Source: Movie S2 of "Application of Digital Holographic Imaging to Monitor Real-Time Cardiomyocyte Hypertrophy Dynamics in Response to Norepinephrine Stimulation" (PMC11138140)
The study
The authors test whether a digital holographic microscope (Holomonitor M4) placed inside an incubator can follow the surface area and optical volume of single living heart muscle cells over time, with or without norepinephrine.

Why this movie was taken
It is the treated example; a companion movie shows an untreated culture. Primary cardiac cells from postnatal day 1 to 3 rats, in serum-free medium with 10 µM norepinephrine. Imaging began about 1 to 2 h after the drug was added. Cultures mix cardiomyocytes and non-cardiomyocytes; there is no stain, and the authors tell them apart by size, thickness and motility. Single panel: a tilted three-dimensional reconstruction of one field. Colour and relief report cell thickness, from black (0) through blue, purple and orange to yellow (10 µm). One frame every 20 min for 24 h (73 frames); no clock is printed. Scale bar 200 µm, marked every 50 µm; the view is in perspective.

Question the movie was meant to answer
Do the shape, spread and thickness of the cells change during 24 h of imaging with norepinephrine, and if so how and when?

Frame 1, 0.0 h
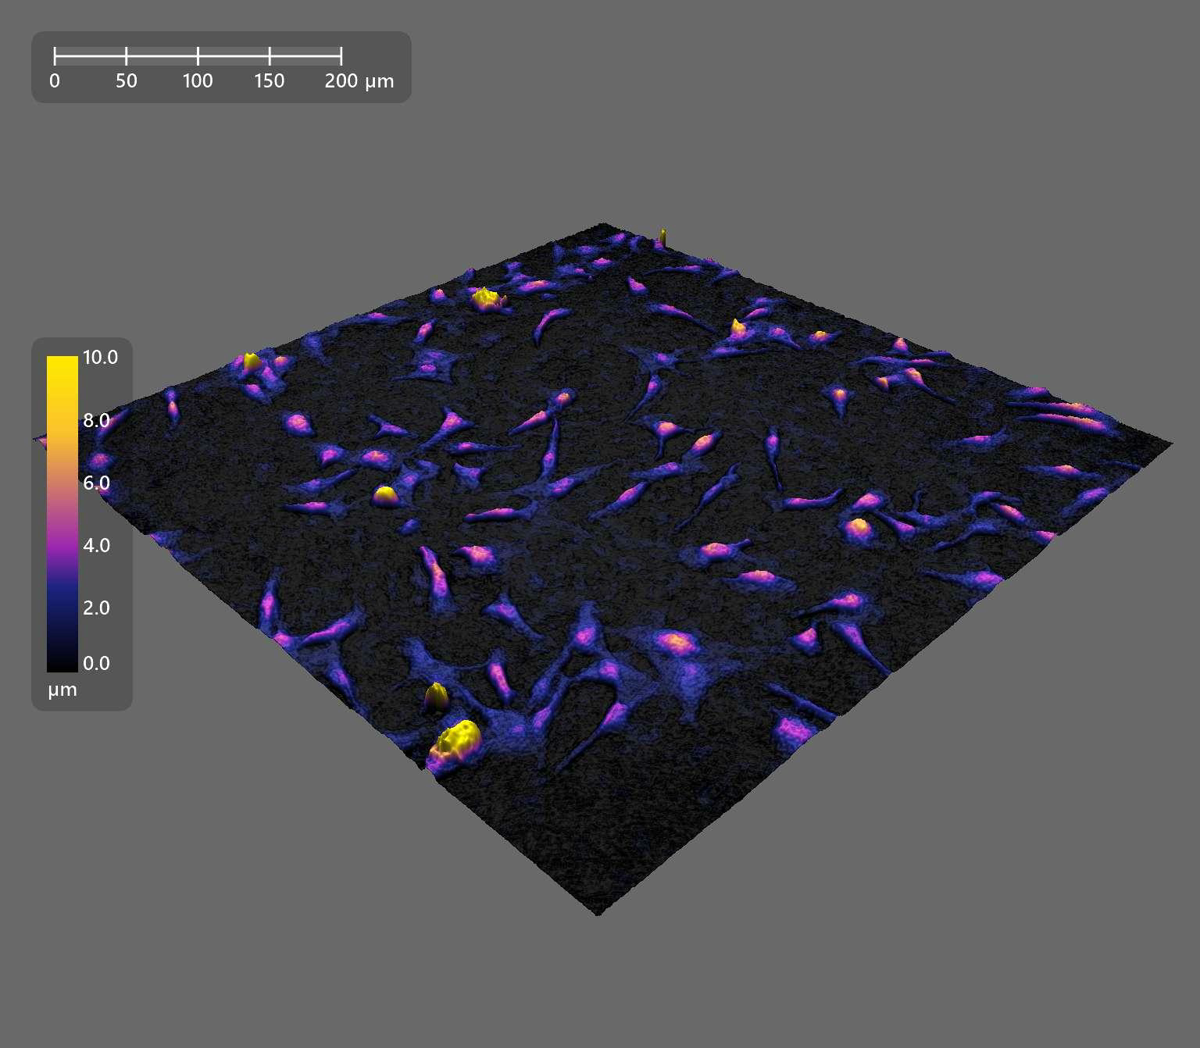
This is a mixed culture from newborn rat heart: cardiomyocytes, which carry the contractile myofibrils, and non-cardiomyocytes, mostly fibroblasts in such preparations, which crawl and can divide. Norepinephrine is the sympathetic nerves' signal to the heart. In other work on neonatal cardiomyocytes, α1-adrenergic receptors act through Gq, phospholipase C and protein kinase C to drive protein synthesis and sarcomere assembly, while β-receptors raise cAMP and beating rate. Hypertrophic growth usually builds over a day or more, so this movie asks whether its early part shows as spreading, thickening or both. Thickness here is inferred from optical delay, so denser cell contents can also read as height.

The cells are already attached and sparsely spread, with much bare substrate between them. Many are spindles or small polygons, about 3–6 µm thick at the centre, probably over the nucleus, thinning to 1–2 µm at their margins and processes. Near the front of the field, broader, flatter cells touch through thin extensions. A few compact bodies reach the 10 µm ceiling; these are probably rounded, poorly attached or dying cells, or clumps. Shape alone cannot securely identify the myocytes, and because the drug has acted for 1–2 h, this is not an untreated baseline.

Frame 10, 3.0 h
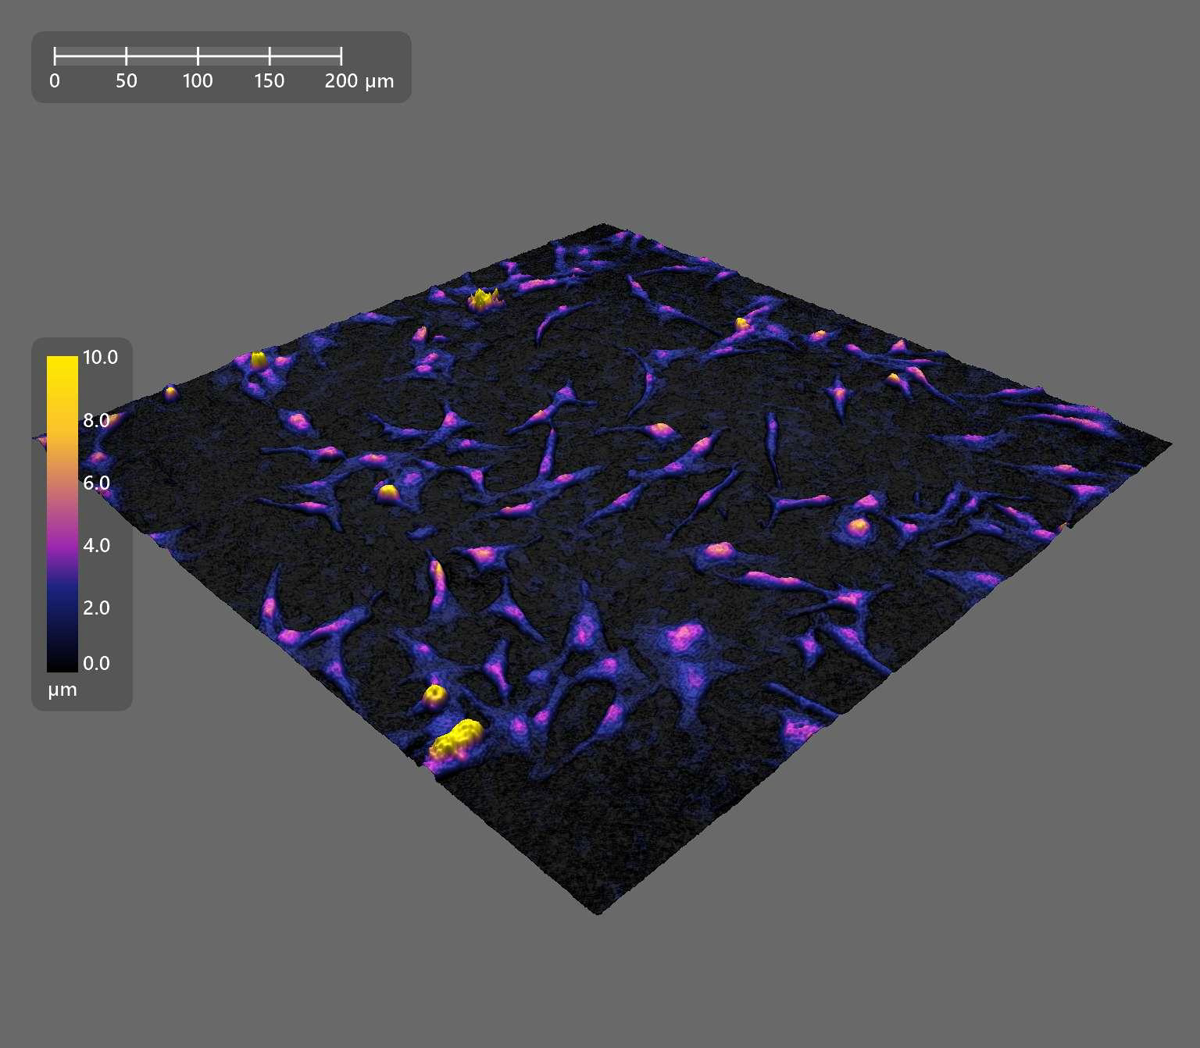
Over these 3 h, the cells mainly reshape and extend processes instead of uniformly thickening. One compact cell in the front half draws out into a long spindle, mostly after 1 h, and reaches a neighbour. A stubby spindle to the left of the broad pair and a compact cell to its right both change into thin-armed polygons. The broad cell's centre falls from roughly 6–7 to about 5 µm, consistent with its contents being redistributed into a flatter shape. Actin-driven protrusion with new adhesions probably powers this; it can change a cell's footprint without adding mass.

Spreading is not one-way: a mid-field spindle shortens and thickens by 0.7 h, then lengthens again by 3 h, probably through actomyosin retraction and re-extension. Near the far left edge, an elongated cell becomes a small, thick, round body between about 1.3 and 2.3 h; detachment, death and mitotic rounding all remain possible. A small, thin cell crawls past it at the same time and is gone by 3 h, so fast non-cardiomyocyte-like motility is present from the start.

Norepinephrine may contribute, but recovery after plating or ordinary fibroblast motility could do the same. Hypertrophic growth is not yet evident.

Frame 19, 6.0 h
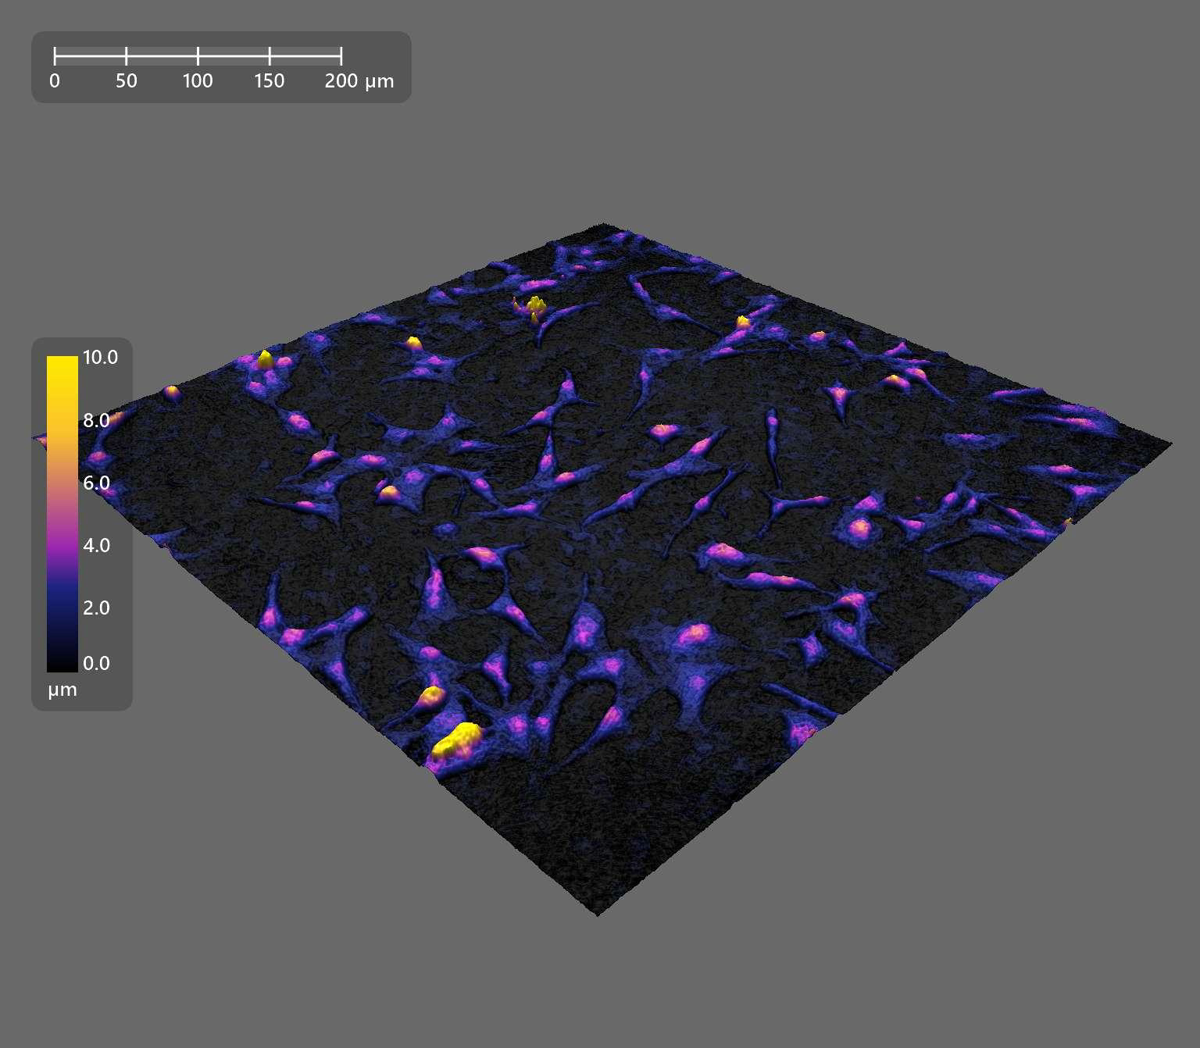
The cells keep redistributing their contents, with no sign yet of a shared gain in thickness. Several tall cells flatten: the thick spindle left of the broad pair drops from about 8 µm at its tip to 4–5 µm as it widens, mostly after 5 h, and a round-centred cell on the right falls from roughly 7–8 to 5–6 µm. Stronger adhesion and actin-driven spreading probably lower these peaks, so a thinner centre need not mean lost mass. The broad cell also pushes out a thin sheet, and near that widening spindle two cells become joined by a thin, arched process early on.

Other cells contract. Toward the back left, one cell rounds to about 10 µm by 4.7 h and remains tall through 6 h without visibly dividing; detachment or strong contraction seems likelier than mitosis, which usually finishes sooner. The jagged clump at the back travels toward a curved spindle, fastest between 4 and 5.3 h, either crawling or being pulled by attached cells.

This mixture of spreading and rounding looks like motility; norepinephrine's share remains unresolved.

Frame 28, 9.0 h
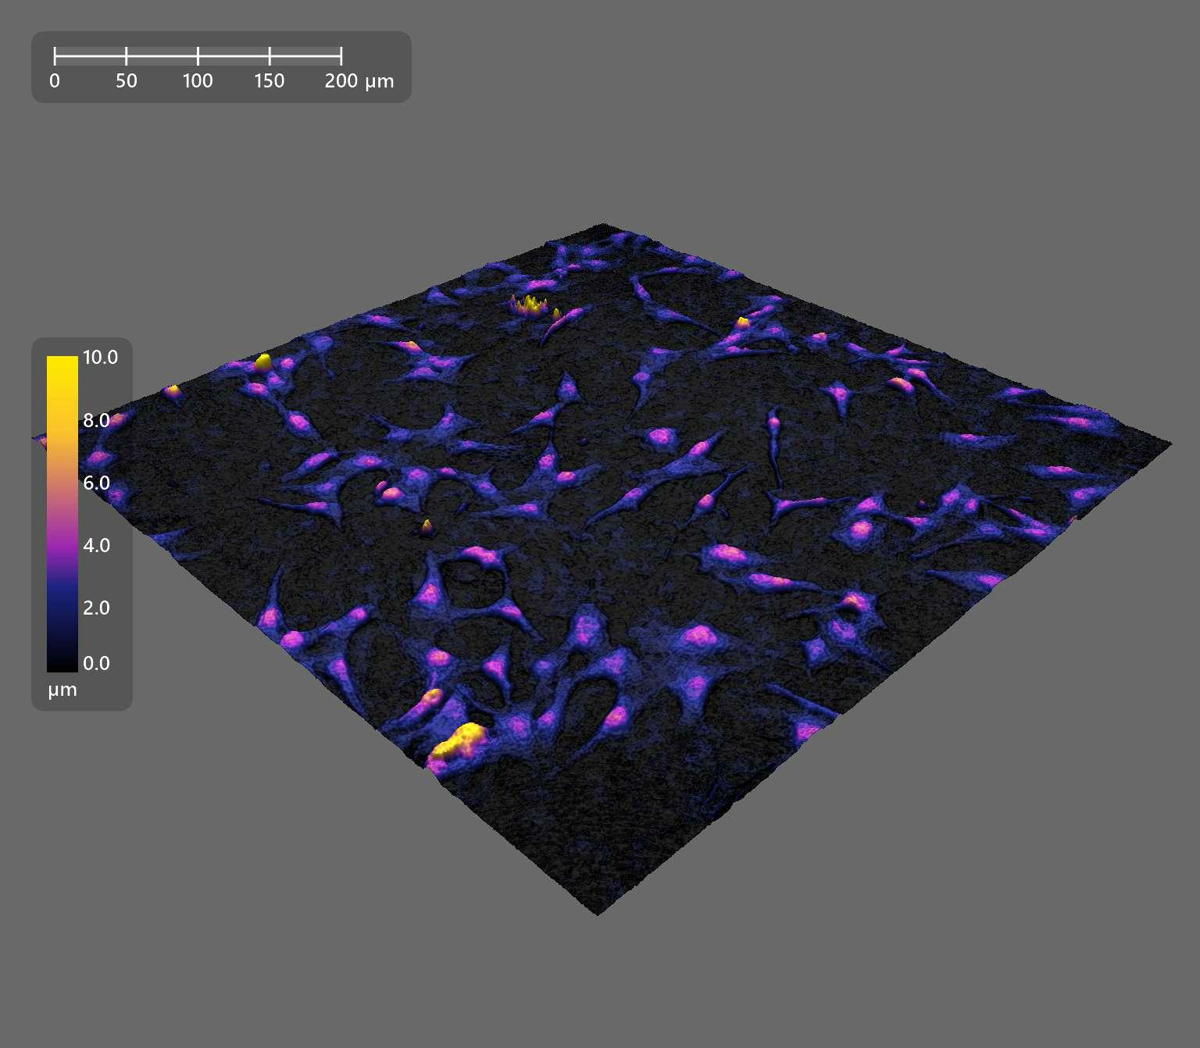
Most surviving cells are settling into flatter, better-anchored shapes, still with no shared gain in thickness. The round cell in mid-field falls from about 6–7 to 4–5 µm as it widens, mostly by 7.3 h, and a spindle in the front left becomes broader around its centre. Actin-driven spreading and new adhesions would explain both without added mass. The back-left cell that rounded up earlier also drops, from about 10 to 6–7 µm, mainly after 7.3 h, while it extends a process. It never divides and stays beside the same neighbour, so it had contracted or partly detached reversibly instead of dying.

One small, flat cell left of centre does the opposite: it collapses into a narrow body by 6.7–7.0 h, then stays tall and isolated through 9 h without dividing. Death is likely, though detachment is possible. At the back, the curved spindle shortens as the jagged clump separates from it, so their contact was not lasting; the clump's sharp peaks may be partly phase errors.

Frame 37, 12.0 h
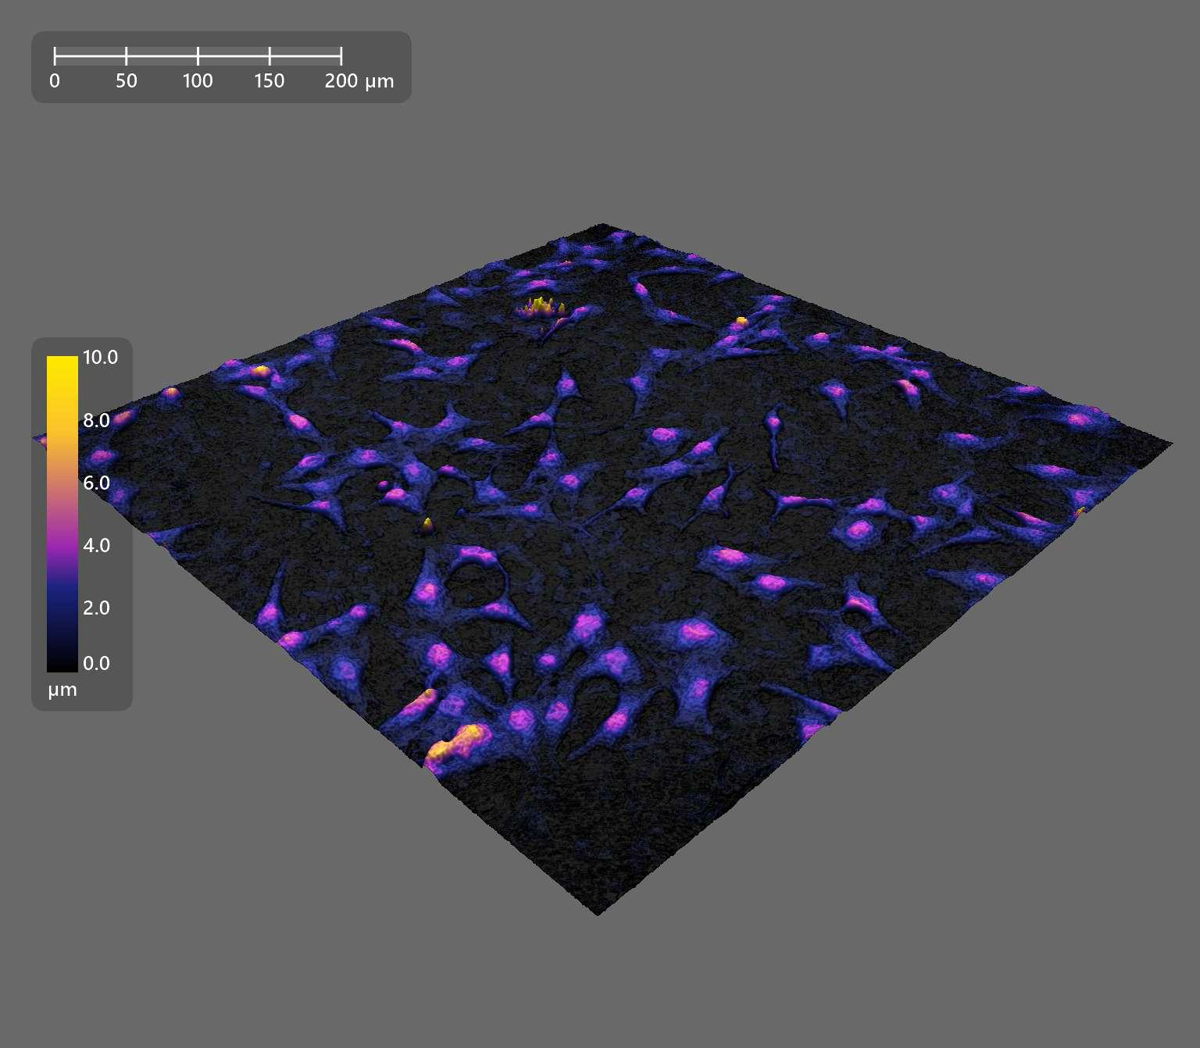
A very thin cell makes a brief pass along the bare front edge: it enters beside the front-left mass by 9.3 h, follows the edge for about 70 µm and leaves at the front corner after 11 h. Its speed and flatness, about 2–3 µm, fit a motile non-cardiomyocyte, perhaps a fibroblast.

Meanwhile, flattening of the tallest cells continues. The thick mass in the front left falls from the 10 µm ceiling to about 7–8 µm, mainly after 10 h, and a tall cell at the left edge also lowers, mostly after 10.7 h. Both probably spread or relax onto the substrate. In the front cluster, centres gain only about 0.2 µm on average by 12 h: three or four cells rise by 0.3–0.5 µm, one as its processes narrow, while another falls. Local actomyosin contraction, or a shift of the phase baseline, could account for so small and uneven a change, so it does not show hypertrophy.

On the right, a rounded cell elongates into a spindle beside a small polygon, which stays flat and spreads toward it. The narrow collapsed body never respreads, strengthening the case for death. At the back, the jagged clump again meets the curved spindle, so their earlier separation was temporary.

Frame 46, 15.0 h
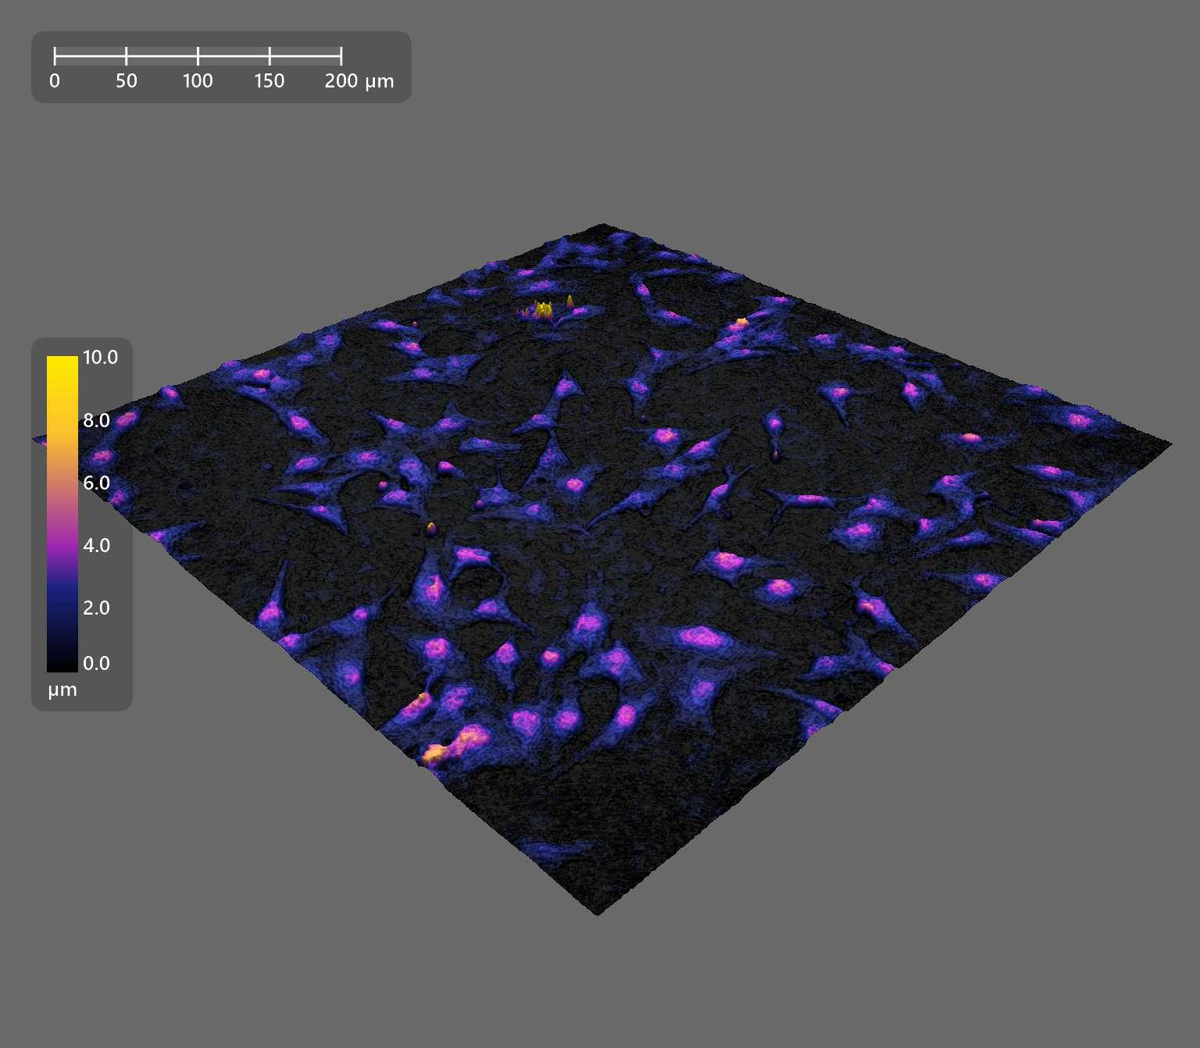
A very thin, strikingly mobile cell again crosses the bare substrate in front, so non-cardiomyocyte migration accounts for the largest change. It enters at the right front edge about 13 h, meets the broad cell's lower process by 13.3 h and separates by 14 h. It then runs about 70 µm toward the front by 14.7 h, some 60 µm of it in a single 20 min interval, and reaches the front-left edge by 15 h, only about 2–3 µm thick. If it is one cell throughout, that burst is fast for a fibroblast; a macrophage-like cell is possible, and it may be the cell that passed along this edge earlier. Neonatal cardiomyocytes usually move far less.

Settled cells behave differently. The front-cluster centres hold near 4 µm without a clear further rise, which does not suggest progressive thickening under norepinephrine. The front-left mass resolves into two peaks and lowers mainly in its inner part, to about 5–6 µm, while its outer tip stays near 8 µm, consistent with uneven spreading. A tall cell at the left edge also flattens, to about 5 µm. The collapsed body remains small and never respreads, again favouring death.

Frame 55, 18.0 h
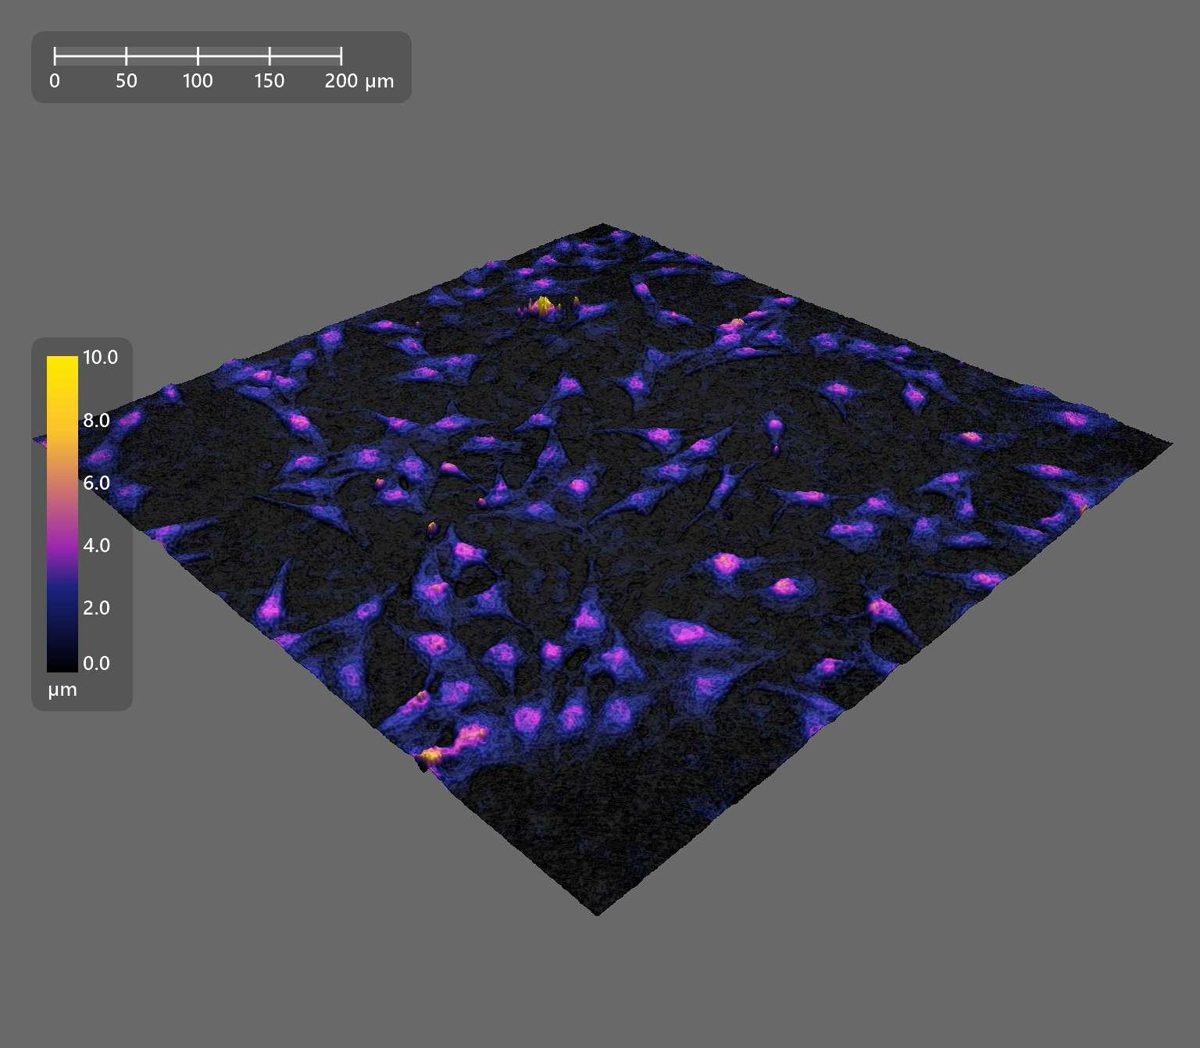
The migrating cell reverses course without thickening, behaviour that fits a motile non-cardiomyocyte better than a hypertrophying myocyte. It moves toward the front-left mass until 15.7 h, then turns away and crosses the bare substrate as a flat spindle, about 2–3 µm thick, in bursts of roughly 30 µm per 20 min, just after 15.7 h and again just after 16.7 h. By 18 h only a faint trace remains near the right front edge, so it has probably left or spread very thin. Rho-family GTPases may have switched its leading edge. Contact repulsion is possible: it comes close to the mass's thin margin, but no clear contact is seen.

The settled cells mostly adjust their shape in place. In the front row, a tapered cell pulls in and becomes rounder by 16.7 h, while its neighbours hold near 4 µm. A mid-field spindle and a polygon on the right both flatten, and the tall cell at the back falls from about 7–8 to 5–6 µm, probably through spreading. After 18 h of imaging, there is still no shared thickening at the cell centres. The cells nevertheless cover about a quarter more substrate than at the start, so a modest volume gain could be hidden by spreading.

